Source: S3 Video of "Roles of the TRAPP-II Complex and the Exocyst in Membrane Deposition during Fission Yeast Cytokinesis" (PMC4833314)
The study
The authors use live imaging, photobleaching, mutants and electron microscopy in the fission yeast Schizosaccharomyces pombe to ask where and when plasma membrane is added and removed during cell division, and which factors take part.

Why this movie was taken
It is a photobleaching (FRAP) test of the dynamics of Psy1, a plasma-membrane t-SNARE. Cells express GFP-Psy1 and Rlc1-tdTomato (myosin light chain, marks the contractile ring). Columns: left DIC, middle Rlc1-tdTomato, right GFP-Psy1. Top row: interphase cells bleached at the cell side; bottom row: a cell with a constricting ring, bleached at the division site. One middle focal plane. GFP-Psy1 was taken every 10 s for about 20 min, DIC and Rlc1 once a minute, so those two panels update less often. The printed clock runs 0 to 1210 s; whether its 0 s frame is just before or after bleaching is not stated. No scale bar is visible.

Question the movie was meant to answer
Does GFP-Psy1 signal return after bleaching at each place, and if so, when and where along the membrane?

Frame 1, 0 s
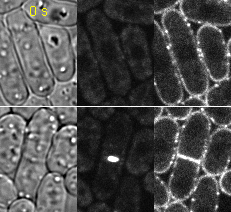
These fission yeast cells are walled rods whose plasma membrane carries Psy1, a t-SNARE that pairs with vesicle SNAREs so that secretory vesicles can fuse and add membrane and cargo. During division, an actomyosin ring constricts while septum wall is built behind it, and the furrow needs new plasma membrane on both daughter sides. Psy1 is membrane-anchored, so after bleaching, fluorescence can return only by lateral diffusion from unbleached membrane or by delivery on vesicles. The place and timing of recovery should help separate these routes, although bleached protein may also be removed by endocytosis.

The bleach does not appear to have taken effect yet: GFP-Psy1 outlines the interphase cells without an obvious gap, and the division site is still brightly labelled. The interphase cells have no Rlc1 ring. Their lateral membranes carry bright Psy1 puncta, possibly membrane folds or local clusters, and look strongest where neighbouring cells touch and two membranes overlap.

In the dividing cell, Rlc1 is concentrated in a short bar about half the cell's width, so the ring is well into constriction. Psy1 forms a brighter line across the whole division plane, probably because the two furrow membranes lie too close to resolve, perhaps with extra Psy1 delivered there.

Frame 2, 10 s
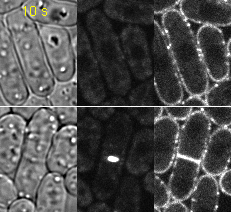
Psy1 is still at its unbleached steady state, so this is effectively a second baseline. The division plane remains the brightest membrane in the dividing cell, and the interphase cells show no gap along their sides.

The interval does add something about the puncta. Most of the bright Psy1 spots along the lateral membranes keep their positions over 10 s, with only flicker-sized changes in brightness. Spots this persistent fit stable membrane structures better than single secretory vesicles, which would be expected to appear and then disperse as they fuse. In other work on fission yeast, eisosomes form long-lived furrows along the cell sides, so these spots may be Psy1 in such folds, though nothing here marks eisosomes. A stable pattern does not mean immobile Psy1: molecules could be exchanging through it at constant density, which only bleaching can reveal.

Ring progress cannot be judged, because the Rlc1 panel still repeats its first image.

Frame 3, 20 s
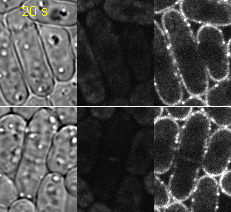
The experiment has now destroyed fluorescence on Psy1 at both test sites, confirming that the 0 and 10 s frames were pre-bleach. The two interphase cells have lost Psy1 signal along the sides where they touch, puncta included, while puncta elsewhere stay in place. In the dividing cell, the division plane has gone from the brightest membrane to a barely visible line, and the adjoining lateral membranes are dark too. DIC still shows intact cell sides and a line across the division plane, so Psy1 is almost certainly still there but dark, and the membrane has not retracted.

Rlc1 has dropped to a faint trace in the same step, most likely because the bleach also hit tdTomato; such an abrupt loss would not fit ring constriction or disassembly.

The gaps still have fairly distinct ends, so lateral diffusion has not refilled them within at most 10 s. The faint line at the division plane is probably residual unbleached GFP, although a little very early recovery cannot be excluded.

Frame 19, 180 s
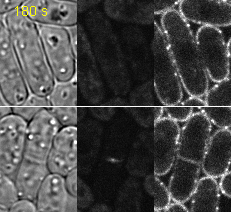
The dividing cell is refilling its division plane with fluorescent Psy1, while the interphase sides have barely recovered. Both sites gain a little within the first 10–30 s, reaching roughly 15% of their pre-bleach signal, perhaps as GFP leaves a reversible dark state or a small mobile pool spreads. The interphase gap then stays flat, but the furrow keeps climbing to about a quarter of its pre-bleach level by 180 s. Its signal returns across the whole plane, without a front moving inward from the cell edges, while the adjoining bleached sides gain little. This favours vesicle delivery into the furrow membranes. In another movie of this study, the vesicle SNARE Syb1 reappears at bleached division sites within about two minutes. Diffusion from furrow membrane above and below the focal plane could also refill it without an edge front, and vesicles are not seen here.

Where the interphase cells touch, puncta do not clearly return. Slow lateral movement and little delivery to non-growing sides would explain this; other yeast membrane proteins also recover very little within 10 minutes (PMC7291136).

Rlc1 is partly back at the division plane by 150 s, at roughly a fifth of its earlier signal, supporting bleaching rather than ring disassembly. Unbleached myosin may have exchanged into the ring, but a focus shift at the same update could instead have brought less-bleached parts of it into view.

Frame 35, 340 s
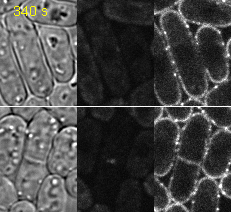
The dividing cell is still adding fluorescent Psy1 to its furrow membrane, now more slowly than in the first minute. The division plane brightens from about a quarter to about a third of its pre-bleach level between 180 and 340 s, a steady rise that frame-to-frame flicker partly hides. Continued delivery while the ring is closing would explain it. The adjoining bleached sides look a little more continuous but remain weak, so the furrow still outpaces the membrane that a purely lateral supply would have to cross.

The Rlc1 ring is probably still constricting: its bar is clearly shorter than at 180 s and carries about half as much signal. The change appears in one step at 280 s because that panel updates rarely, and DIC focus shifts at the same update, so neither the rate nor a loss of myosin can be read from it.

The interphase cells keep their gap more than five minutes after bleaching, with only faint signal inside and little inward movement of its ends. Unbleached puncta beyond it hold their places. This strengthens the case for slow lateral spread and little delivery at these sides.

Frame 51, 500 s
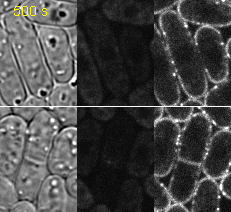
The dividing cell has probably finished, or nearly finished, constricting its ring. Rlc1 goes from a short bar to a faint dot at the division plane, as expected when a ring closes and myosin leaves. The change appears in a single step at 410 s, when that panel updates for the first time since 280 s and DIC focus also shifts, so closure cannot be timed more closely and a remnant could lie partly out of plane.

Psy1 continues to accumulate along the division plane as the ring signal fades, rising from about a third to just over two-fifths of its pre-bleach level and levelling off only near 480 s. New t-SNARE therefore still reaches the septum membranes during the last stage of closure, and it stays there rather than leaving with the ring. A slowing once the furrow needs no more membrane would fit this timing, although one cell cannot show that closure ends delivery. The two daughter membranes remain unresolved.

The interphase sides still show their gap, without returning puncta, extending the contrast past eight minutes.

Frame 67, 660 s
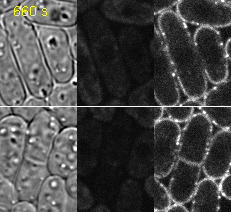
The dividing cell has lost its last distinct Rlc1 dot: at 540 s only a weak smear, barely above background, remains at the division plane. This supports the earlier reading that the ring had closed and was shedding its myosin, although DIC focus shifts at the same update and a remnant could be out of plane.

The furrow membrane keeps its Psy1 as a continuous line with no further gain, holding at about two-fifths of the pre-bleach level. Recovery has therefore levelled off at about the time the ring disappeared, probably because delivery has slowed or now matches removal. DIC still shows the septum across the plane and the daughters have not separated. They are probably still maturing the septum wall, which in other fission yeast work precedes its digestion, but nothing here marks that process.

The interphase cells keep their gap more than ten minutes after bleaching. Its ends have barely moved, only faint signal lies inside, and the bright puncta outside it remain in place. Psy1 exchange along these non-growing sides is therefore slow by any route.

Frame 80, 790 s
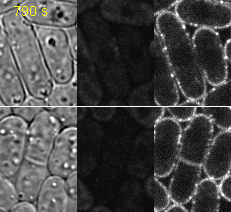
The system is close to steady: the dividing cell holds Psy1 along its septum membranes at the plateau reached near 480 s, with no gain beyond flicker. Having lasted for minutes after the last Rlc1 dot disappeared, Psy1 is clearly a resident of the new membrane. DIC still shows an intact septum between joined daughters. The neighbouring lateral membrane remains dim in places just beside the septum, so it still lags the furrow.

The touching interphase sides keep their gap beyond 12 minutes after bleaching, its ends nearly fixed and its puncta absent. Weak signal inside could be slow diffusion or out-of-focus membrane.

The long interphase cell does show faint Rlc1 specks on its side near mid-length. Hints of one have recurred there since the 280 s update, and at 670 s they are slightly clearer. They might be myosin joining cortical nodes, which in other fission yeast work precede ring assembly as cells enter mitosis. They are barely above background, and no ring is visible, so this is only a guess.

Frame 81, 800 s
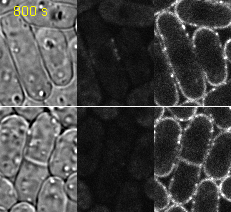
The long interphase cell is probably preparing to divide. The faint Rlc1 specks on its side have become a distinct row of at least three dots near mid-length, and even fainter signal lies on the opposite side. This strengthens the earlier guess: in other fission yeast work, myosin II joins cortical nodes around the cell middle as mitosis approaches, and the nodes condense into a ring 10–12 minutes after the spindle pole bodies separate (PMC9467510). The dots are still spread along the cell's length, so they have not condensed. Rlc1 was last updated 130 s earlier and DIC focus shifts at this update, so the brightening may be partly nodes coming into focus and its speed cannot be judged.

The dots sit on bleached membrane, yet Psy1 shows no new signal there. Myosin recruitment has therefore not visibly brought Psy1 delivery with it so far.

The dividing cell is unchanged, with its Psy1-labelled septum membranes still at the plateau.

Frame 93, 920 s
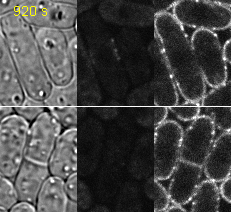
Neither cell visibly changed its Psy1 distribution over these two minutes, so the contrast between the sites persists. The dividing cell keeps Psy1 in one straight, continuous line along its septum membranes, with no gain beyond flicker. That line has not split or bowed into two rounded ends, so the daughters have probably not begun to separate.

The touching interphase sides still have their gap about 15 minutes after bleaching. Bright puncta along the long cell's opposite side hold their positions throughout, so slow exchange in the gap goes with a membrane whose Psy1 pattern is stable overall. This still cannot distinguish slow diffusion from a fraction of Psy1 held in fixed structures.

Psy1 also remains sparse where the myosin dots were last seen, so no local delivery is apparent. Whether those dots are condensing into a ring cannot be judged: the Rlc1 and DIC panels appear to repeat the 800 s images, so the dots' unchanged layout is not evidence that the nodes are stationary.

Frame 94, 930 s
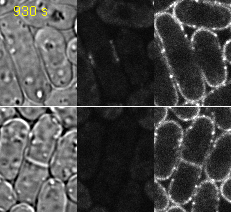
The long interphase cell now looks committed to building a division ring. Rlc1 appears at mid-length on both sides, the previously faint side having brightened into distinct spots. The two patches face each other across the cell's long axis, as expected where one middle focal plane cuts a band of myosin nodes encircling this cell. That makes ownership by the touching neighbour unlikely and supports entry into mitosis, although no nuclear or spindle marker confirms it.

On the bleached side, the dots now partly merge into a streak, perhaps because more myosin has joined or nodes have begun to link. The band still spans about the same length along the cell, so it has not condensed. Rlc1 and DIC updated together with a focus shift, so part of the brightening may be optical.

Psy1 shows no matching gain on either the bleached or unbleached side, so myosin is accumulating without visible local t-SNARE enrichment. The other cell's septum membranes are unchanged.

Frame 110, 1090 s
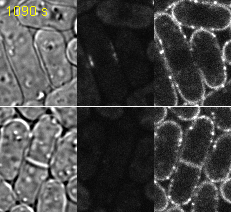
The long interphase cell may be starting to gather its myosin nodes into a ring. On its bleached side, the Rlc1 band is about a quarter shorter than at 930 s: the end nearer one cell tip has faded and the brightest dot now lies further inside. On the unbleached side, Rlc1 is almost twice as bright, though its streak is no shorter. In other fission yeast work, actomyosin pulls nodes together this way. Here, however, the change comes in one Rlc1 update, at 1060 s, together with a DIC focus shift. The two sides also changed brightness in opposite directions, so tilt or focus could explain part of it. The band is not yet a compact ring.

Psy1 shows no local gain beside the myosin. The bleached gap persists about 18 minutes after bleaching, but a weak Psy1 tail now reaches a little way into it from one end. Slow lateral spread could produce this, as could sliding or tilt of the touching cells, because the other end has dimmed slightly. Early ring assembly has not visibly triggered t-SNARE delivery.

The dividing cell holds its Psy1 plateau along a straight septum, and its daughters remain joined.

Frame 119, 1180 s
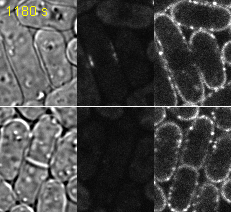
The daughter cells are now separating. Their Psy1-labelled division plane stays straight through 1120 s. At 1130–1140 s one daughter's far tip is abruptly pushed outward, more than the general drift, while the edges part and the new ends bulge, most clearly as a dome on that daughter; its partner's end is fainter and bends mainly at one corner. In other fission yeast work, the glucanases Agn1 and Eng1 degrade the primary septum to start separation (PMC10890454), and turgor then rounds the freed ends. Such mechanical release could explain a change this abrupt after a long wait, although neither enzymes nor pressure are seen. The centre may still be in contact. DIC still shows a straight septum only because that panel and Rlc1 have not updated.

Psy1 remains on the rounding ends, confirming retention in membrane made during division. The interphase gap persists near 19 minutes. A faint Psy1 spot inside the long cell, seen from about 1160 s, might be an internal membrane compartment, but its identity is unknown.

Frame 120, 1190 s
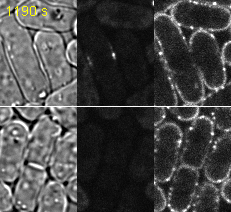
The daughter cells are splitting from the rim inward. The updated DIC now agrees with the Psy1 outlines: dark notches have opened at both edges of the septum, and the bright line between them is only about two-thirds of its former length. The middle probably still holds the daughters together. This order fits other fission yeast work, where digestion of the surrounding wall frees the edges and turgor bends the new ends outward. Psy1 itself did not change over these 10 s, so the DIC step reflects opening since that panel's last update.

The long interphase cell is probably gathering its myosin nodes. On the bleached side the Rlc1 band has shortened again, to about two-thirds of its length at 930 s, although it is now brighter: most signal sits in one bright spot with a fainter tail. A band that shrinks over two successive updates while gaining signal is hard to explain by defocus alone. The opposite streak, directly across the cell, has dimmed and broken up, so focus or tilt still affects brightness and a compact ring has not formed. Psy1 still shows no gain beside the myosin, and its gap persists.

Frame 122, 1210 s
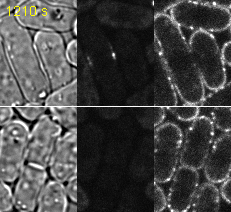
The daughters remain partly separated, and their new ends hold their shape over these 20 s. The dome on one daughter keeps the curvature it had reached by about 1160 s, and the partner's corners look rounded in some frames but not measurably more than at 1190 s. The two membranes still merge near the middle, so complete separation is not shown. The abrupt bulging has therefore paused, perhaps because wall at the centre still resists turgor.

In the long interphase cell, the faint internal Psy1 spot has faded or left the focal plane, as a mobile compartment could. The bleached gap remains nearly 20 minutes after bleaching, and Psy1 shows no gain beside the myosin. DIC and Rlc1 have not updated, so they say nothing new about wall splitting or node condensation.

Over the movie, Psy1 returned across the furrow to about two-fifths of its pre-bleach level within eight minutes, but the interphase sides stayed near 15%. This supports vesicle delivery directed to the division site plus slow lateral exchange, although one example of each, unresolved paired membranes and unseen vesicles leave the exact contributions open.

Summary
Fission yeast add membrane where growth or division needs it, using vesicles that fuse through t-SNAREs such as Psy1. Before bleaching (0–10 s), Psy1 outlined every cell and was brightest across the division plane, where two furrow membranes lie unresolved behind a constricting Rlc1 ring. By 20 s, bleaching had darkened the touching interphase sides and the division site. The furrow regained a continuous Psy1 line by 50 s and kept brightening until about 480 s, then held at roughly two-fifths of its original level. The ring shrank to a faint dot by the 410 s update and had lost even that by 540 s, while Psy1 stayed in the septum membranes. At 1130–1140 s the daughters began separating from the rim, and their new ends rounded, probably under turgor. The interphase gap persisted to 1210 s. Meanwhile, the long interphase cell gathered Rlc1 at mid-length from about 800 s into a band that had shortened by 1190 s, probably preparing for division.

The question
The movie answers this partly. Psy1 signal returns clearly at the division site: about 5% of its pre-bleach level at 20 s, 15% at 50 s, a quarter at 180 s, a third at 340 s and a plateau just above two-fifths from about 480 s. It reappears across the whole plane, without a visible front from the edges, while the adjoining bleached sides lag. The interphase sides make only the small early step, to about 15%, and then stay there, apart from a weak tail entering from one end late in the movie. Directed vesicle delivery to the furrow, plus slow lateral exchange, is the best explanation. Vesicles are unseen, furrow membrane outside the focal plane could contribute, paired membranes are unresolved, acquisition bleaching may lower the plateau, and few cells were tested, so the contributions and true rates remain open.

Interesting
The furrow's recovery ends at about the time the ring disappears: Psy1 stops rising near 480 s, and the last Rlc1 dot goes between 410 and 540 s. Ring closure may end the need for new membrane, or delivery and removal may simply have come into balance. I am confident of the rise and plateau, but one cell cannot link them to closure. Bleaching cells at defined ring diameters, or after closure, would test it.

Myosin arrives at the long cell's middle from 800 s without visible Psy1 gain, even on bleached membrane. Early ring assembly may not suffice to recruit delivery. I am fairly confident of the myosin band and its shortening, less so of the missing delivery. Longer imaging with a spindle-pole marker, bleaching at defined stages, would test this.

Separation follows loss of the ring dot by about ten minutes, opens rim-first, and one daughter bulges more than its partner. Uneven wall release or stiffness could explain the asymmetry. I am confident of the order, but only moderately of the asymmetry in one middle plane. Wall dyes, glucanase mutants and osmotic shifts would test it.

Many lateral Psy1 puncta outside the bleach persist, while those inside do not clearly return. Psy1 may sit in stable folds such as eisosomes; this is a guess. Pil1 co-imaging, *pil1* deletion and bleaching single puncta would test it.

